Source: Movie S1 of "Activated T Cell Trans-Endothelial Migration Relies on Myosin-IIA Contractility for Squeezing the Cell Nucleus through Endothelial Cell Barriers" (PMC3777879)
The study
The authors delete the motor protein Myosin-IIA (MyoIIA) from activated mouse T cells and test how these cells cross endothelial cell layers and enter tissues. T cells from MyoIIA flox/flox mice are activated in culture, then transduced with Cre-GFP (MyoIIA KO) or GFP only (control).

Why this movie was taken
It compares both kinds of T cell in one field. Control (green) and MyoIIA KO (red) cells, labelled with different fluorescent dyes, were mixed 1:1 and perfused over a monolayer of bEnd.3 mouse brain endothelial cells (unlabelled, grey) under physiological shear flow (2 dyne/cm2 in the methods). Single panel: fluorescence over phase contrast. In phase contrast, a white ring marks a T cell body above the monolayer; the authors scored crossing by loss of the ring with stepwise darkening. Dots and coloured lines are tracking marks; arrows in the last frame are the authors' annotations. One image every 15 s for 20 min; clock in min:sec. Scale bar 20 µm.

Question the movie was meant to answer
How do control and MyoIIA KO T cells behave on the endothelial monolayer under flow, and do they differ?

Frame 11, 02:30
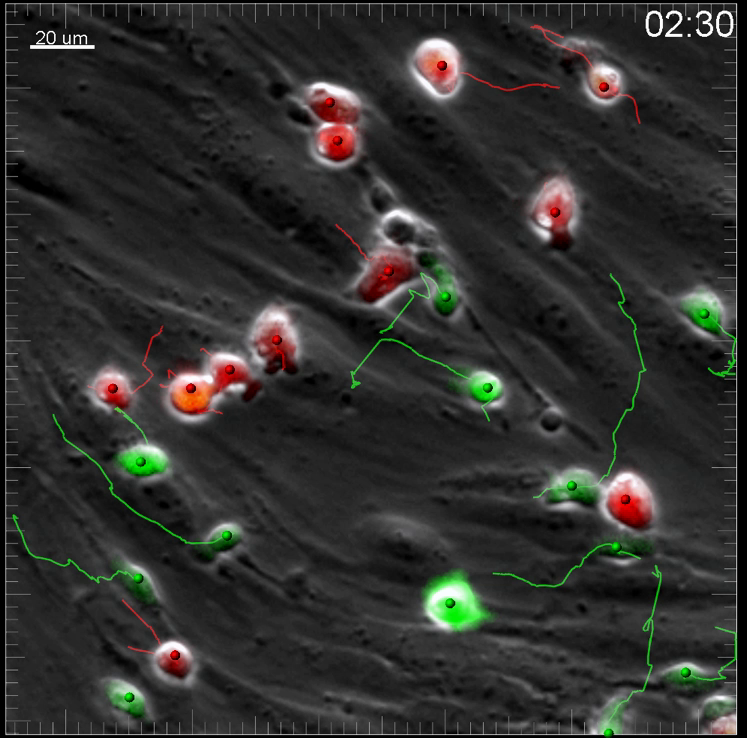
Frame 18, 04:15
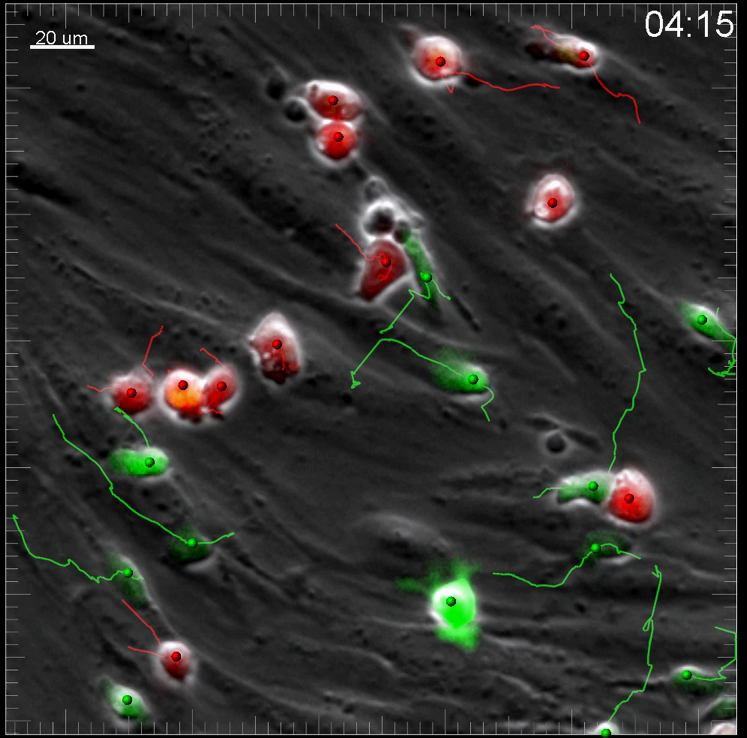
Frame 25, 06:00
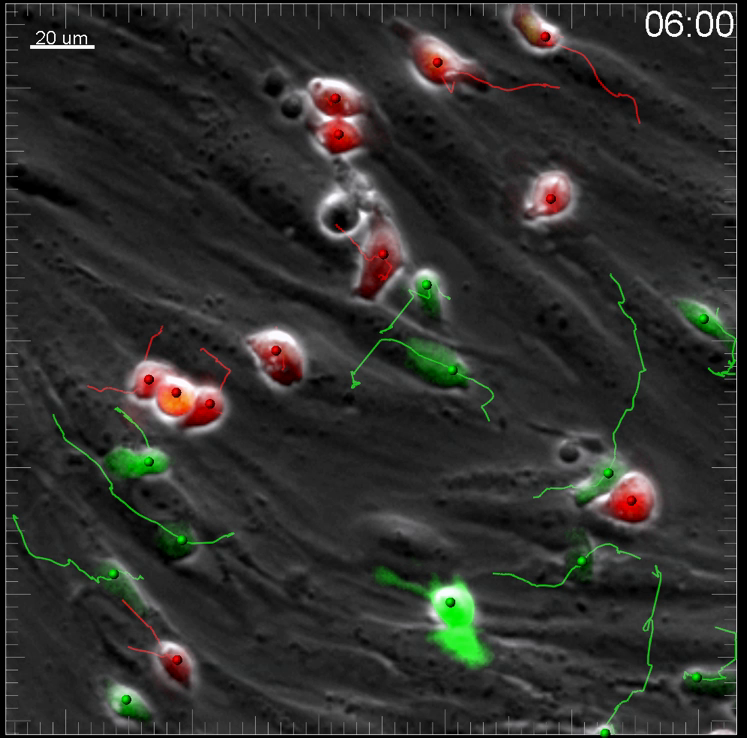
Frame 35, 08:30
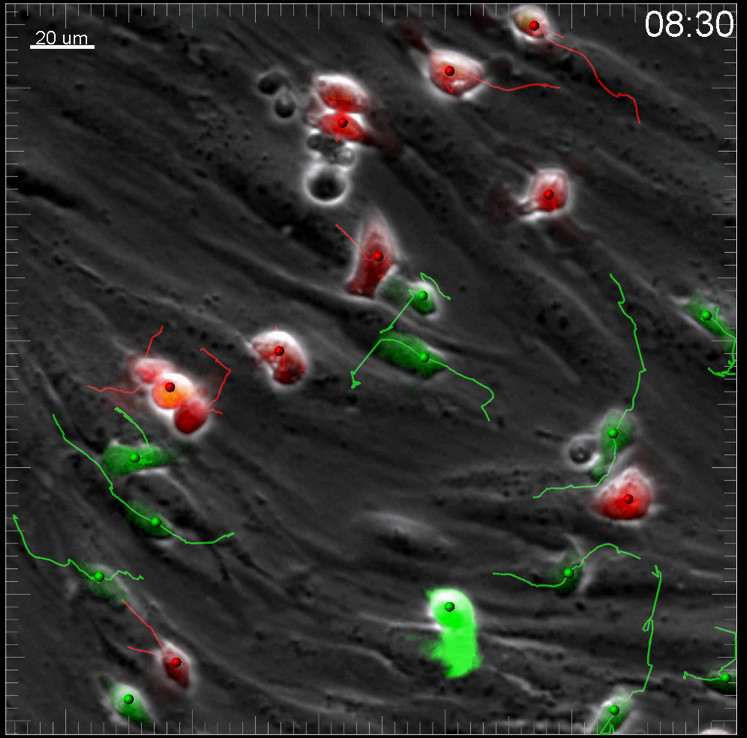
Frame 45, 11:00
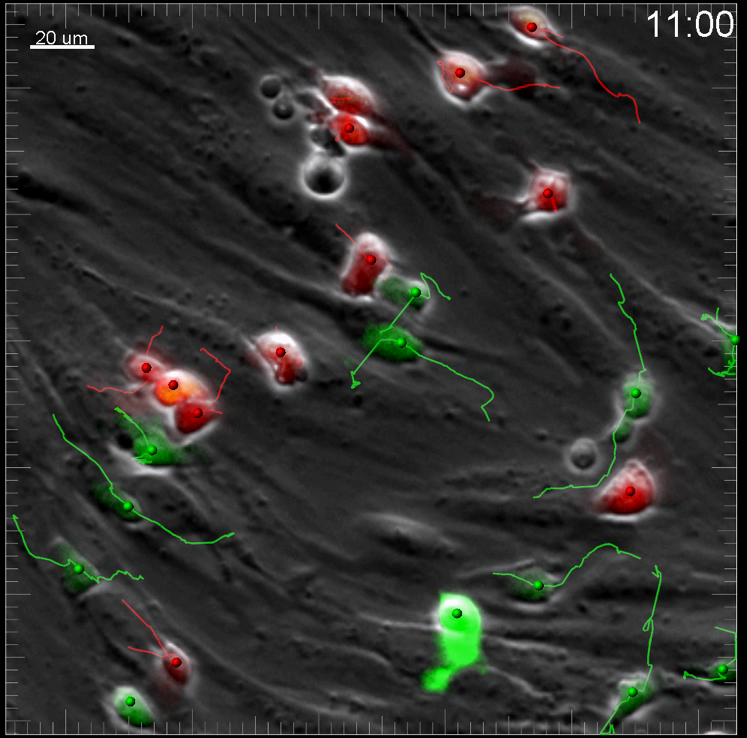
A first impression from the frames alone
Crawling above the endothelium seems to follow flow; crawling beneath it seems to follow the endothelial grain. Seen: the two long-travelling controls marked uncrossed run nearly straight against the flow axis. The lower-right one does so across horizontal endothelial ridges. Controls marked crossed mostly run along the local endothelial long axis: diagonally in the left field, and horizontally, at right angles to flow, where the lower endothelium lies horizontally. Established: T cells on ICAM-1 can crawl upstream through LFA-1. Inference: after crossing, cells lose the shear cue and endothelial or matrix alignment takes over, so path direction could report which side a cell is on. The first central control later turns across the grain, so the rule is not perfect, and few cells are available.

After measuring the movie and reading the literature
T-cell path direction does not reveal side
Two T cells scored as still on top of the vessel-cell layer crawled against the flow and five of seven scored as underneath leaned towards the grain of the layer, but only one of seven cells followed both before and after losing its bright ring made the proposed switch, so path direction is not shown to reveal side.

The reader proposed that T cells above the endothelium steer by flow and those beneath by the endothelial grain. Depth and flow reversal cannot be tested in these movies. The test that can be run, the same cells before and after ring loss, did not show the switch: it appears in both measures in 1 of 7 control cells.

I followed the authors' dots, measured the phase ring and estimated grain from the phase background. Flow runs down the field.

Part of the impression is real. Both long-travelling controls marked uncrossed go upstream, by 71 and 53 um, and the lower-right one crosses ridges at a mean 72 degrees to the grain. Of seven controls marked crossed, five average under 45 degrees to the grain after ring loss; together they average 28 degrees by step and 33 by cell, where random would be 45.

The rule is not shown. Three of seven paired cells came clearly closer to the grain and two turned away from flow. The first upstream walker did the reverse: ringed, it was 67 degrees from flow; ringless, 18. Its arrow reads uncrossed, so either it was partly beneath while going upstream or the ring cannot place it. Cells later marked crossed had similar upstream index before and after (0.17, 0.12), and 12 ringed knockout cells showed no upstream drift. Over 10 controls the grain difference was -13 degrees with an interval including zero. Against my reading, leaving out that one walker gives -21 (-33 to -4); leaving out the other gives -6 (-23 to +10). The answer in controls thus hangs on single cells.

In Movie S4 one control runs 42 um upstream across the grain while its ring fades. Its controls otherwise trend the proposed way, on three ringed steps; its knockouts do not. That is 0 of 1 testable movie.

The paper reports crossing, speed, displacement and nuclear position, with no direction analysis found. The nearest paper opened, PMC4800500, found guidance along endothelial alignment both on and under the layer, with flow parallel to it. Upstream crawling above is published (PMC6527389), as are obstacle-guided paths under bEnd.3 (PMC5810271).

Most likely (70%) this is a selected contrast among few cells that feel both cues. A weak depth-dependent weighting stays possible (about 13-15%); its cause is untested. Confocal depth with flow set across an aligned endothelium would decide.

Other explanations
1) The reader's rule (flow above, grain below): about 15%. For: G and H by arrows; A and E after ring loss; grain difference without G. Against: 1 of 7 paired switches; F and I; E's last step; S4 g3; upstream index 0.17 against 0.12; KO cells. Only 2 control cells carry the 'above' half.
2) Upstream walkers cross faster, mixing states: about 5%. Published on HUVEC (PMC6527389), but here the two best upstream walkers are marked uncrossed.
3) Geometry: the grain is diagonal at left and horizontal below, so upstream-left paths partly match it (A nets 55 um left, 39 up; B 40 left, 19 up). Contributes under any account.
4) Dot jumps: E in frames 55-57 and F in frames 59-63 jump across the grain; these count against the rule and may be rear-body relocation, not crawling. They do not explain G or H.
5) Steering by neighbours (G leaves a large KO cell): possible, untested.

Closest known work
PMC4800500 (opened) is nearest: activated mouse CD4 T cells on AND under aligned endothelium at 2 dyne/cm2 moved along endothelial orientation on both sides. Same: above/below tracking, grain guidance. Differs: flow was parallel to alignment, so the cues were not separated. Left as new: only the weighting of flow against grain by depth when the two cross, which is not shown here.
PMC5810271 (opened): T cells under bEnd.3 under flow; focal adhesions set shared paths. No flow angle in the parts read.
PMC6527389 (opened): T cells on HUVEC first go upstream, then randomly; tracking stopped at transmigration.
PMC8167051 (opened): neutrophils directional above, random with turns below; no grain angle in the passages read.
PMC10651737 and PMC10503216: seen in search only, not opened.

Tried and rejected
Three dot trackers failed and were replaced. Grain at three scales gave similar medians for ringless controls (27, 29, 29 deg). Splitting by final arrows gives a clearer contrast (7 crossed: 25 deg to grain, upstream index 0.07; 3 uncrossed: 46 deg, 0.78), made before the E/F repair and using the final state for the whole track. The first bootstrap also predates the repair and is replaced by a check. S4 by ring: controls 33 deg to grain (<100, 6 cells), 39 (100-140, 7 cells), 72 (>140, 2 cells, 3 steps), which favours the rule; KO >140 35 deg, 8 cells, upstream index -0.31, which does not.

